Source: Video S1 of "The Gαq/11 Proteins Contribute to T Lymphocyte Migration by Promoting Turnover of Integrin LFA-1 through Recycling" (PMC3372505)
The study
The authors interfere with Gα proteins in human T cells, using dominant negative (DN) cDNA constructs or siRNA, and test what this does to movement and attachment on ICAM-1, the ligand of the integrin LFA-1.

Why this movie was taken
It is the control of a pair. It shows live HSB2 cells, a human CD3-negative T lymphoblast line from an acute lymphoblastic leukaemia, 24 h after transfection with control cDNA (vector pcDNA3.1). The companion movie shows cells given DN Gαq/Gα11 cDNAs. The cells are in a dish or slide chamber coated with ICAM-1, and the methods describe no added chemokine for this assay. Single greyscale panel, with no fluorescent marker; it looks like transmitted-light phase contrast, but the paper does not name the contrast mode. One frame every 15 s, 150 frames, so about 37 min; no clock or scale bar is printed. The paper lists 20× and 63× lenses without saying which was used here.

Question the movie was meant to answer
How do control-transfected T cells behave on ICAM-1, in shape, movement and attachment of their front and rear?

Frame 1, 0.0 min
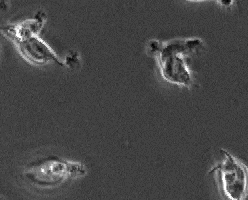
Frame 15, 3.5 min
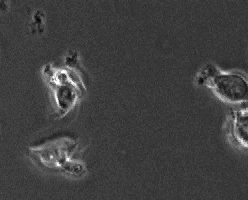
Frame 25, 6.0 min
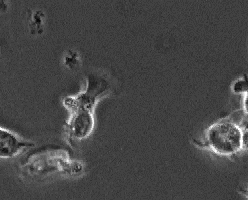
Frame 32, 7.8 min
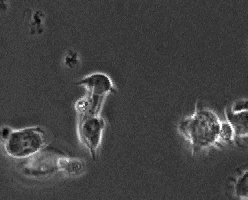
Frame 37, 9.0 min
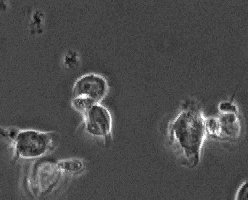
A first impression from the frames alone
The rear starts to slide only after the lifted front re-grips, so rear release may need front traction. Seen: for about 10 min the granular rear hardly moves while the pale, fringed body rounds, swings round it and makes no net progress. Between about 10.2 and 10.8 min the body turns dark, sharp-edged and spiky. The rear holds until about 11.2 min, then slides after the body. Inference: a rear that looks stuck may need no release defect of its own; without front grip, little tension reaches it. According to my earlier summary (not these frames), the companion DN Gαq/Gα11 cells show held rears with swaying pale bodies. This control cell enters and leaves a similar state, so that phenotype could partly reflect weak front adhesion. One cell gives only an order of events.

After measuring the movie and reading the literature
Stuck T cell rear slides after front settles
In one control T cell the rear stayed in place for about 11 minutes while the rest of the cell swung about in a pale, out-of-focus state, then slid forward about 50 seconds after the body settled back into focus; two other cells tested the same way did not show this link, so it remains a single event.

The test that matters most could not be run: nothing here images contact or force. The test that could be run, whether other control cells also hold their rears while the body is pale, came out against a general rule (1 of 3 cells). What remains is a well-measured sequence in one cell.

A crawling T cell usually pulls a raised tail behind a front that grips ICAM-1 through LFA-1. In the lower-left control cell the compact, granular rear held its place for about ten minutes (SD 0.8 px in x) while the body, pale and fringed, swung about it. Neighbours and debris stayed sharp, so the paleness belongs to the cell. At frames 42-43 (10.25-10.5 min) the body turned dark, sharp-edged and spiky. The rear began to slide toward it at frame 46.25 (11.3 min), at about 6 px/min. Within this cell, rear movement was slower with a pale body (r = -0.58, shift p = 0.017), though nearly all of that comes from one transition.

The mechanical reading is plausible: a raised front cannot pull. A second, shorter pale episode in the same cell, again without rear advance, is consistent with it. But the rear stalled at frame 58 while the body was still dark, before that episode. In the middle cell there was no link (r = 0.00), and in the upper-right cell the sign was reversed (r = +0.41), with the caution that both are harder to track. Neighbours also touch the cell at key times. I put the mechanical account at about even odds for this one cell.

The wider idea, that the DN Gαq/11 phenotype is partly weak front adhesion, is not favoured. DN rears are splayed and fibre-rich. In 2 of 2 DN cells with a dark front patch, one lasting at least 7.5 min, the rear stayed put: net 2 and 1 px. The authors report normal static and shear adhesion, more attached uropods and less LFA-1 internalisation. Their roughly 40% lower surface LFA-1 leaves room for a small contribution, and dark contact is not traction.

The paper does not report this timing. The principle is already in print from the same laboratory: fresh adhesions and forward movement rupture the LFA-1 link and release the rear in calpain-inhibited T cells. What is new is only one untreated-like example with a measured lag of about 50 seconds.

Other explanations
1. One upstream change (for example contractility or polarity) drives both body settling and rear release, with no causal force link. For: the whole cell changes shape within one or two frames. Against: the rear waits about 50 s. About 20%.
2. Coincidence or spontaneous weakening of the rear. For: one main event, and 2 of 3 cells show no such link. About 20%.
3. Neighbour contact. For: a dark cell lies beside the body and rear at frames 43-56 and touches the rear in about frames 64-75. Against: it moves right while the rear slides left; body contact at frames 29-32 gave no slide. About 10%.
4. For the DN cells (a separate question): the authors' rear-detachment defect, about 75% as main cause. For: attached uropods 81.5% against 31.5%, less LFA-1 internalisation, normal static and shear adhesion; splayed, fibre-rich rears in the DN cells, 3 of 3 with a visible rear. In 2 of 2 DN cells scored with a dark front patch the rear did not follow: left cell frames 37-67, rear x 72 throughout and y 146-148; right cell frames 76-96, x 127 throughout and y 153-159, net 1 px. Patches reached -42 and -33 grey levels; the control body read -31.5 at frame 48. Against: a dark patch is not proof of traction, DN bodies are mostly pale, only about 50% of cells are transfected, DN surface LFA-1 is about 40% lower, and the left-cell rear tracker is poor after about frame 81 (score 0.44).

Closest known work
PMC2994845 (passages opened), nearest: same laboratory, T cells on ICAM-1, calpain 2. With rear detachment blocked, "fresh adhesions and forward movement caused sufficient membrane tension to rupture the link with LFA-1 and release the trailing edge". Same: new front adhesion and tension freeing a stuck LFA-1 rear. Differs: inhibitor-treated cells, no lifted-front phase, no measured lag. Left as new: one control cell with a roughly 10 min lifted phase and a lag of about 50 s.
PMC3372505 (source, opened): DN rear-attachment defect; no front-rear timing.
Found in search, not opened: PMC3808352, PMC3086868, PMC2684528, PMC6863396.

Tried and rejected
- A general link between pale body and held rear: rejected, 1 of 3 control cells. My first reading of the middle and upper-right cells as looser repeats is withdrawn as evidence.
- Global focus change or stage drift: rejected. Phase-correlation drift was unusable because cells cross the patches, as was the second debris speck; one debris mark carries the drift check.
- Cell 1 after about frame 88: body leaving the frame, so later stalls cannot be scored.
- Third DN cell, upper right: its splayed rear comes into view and stays beside a fixed speck, but it was not tracked.
- Micrometres: no scale in the movie.

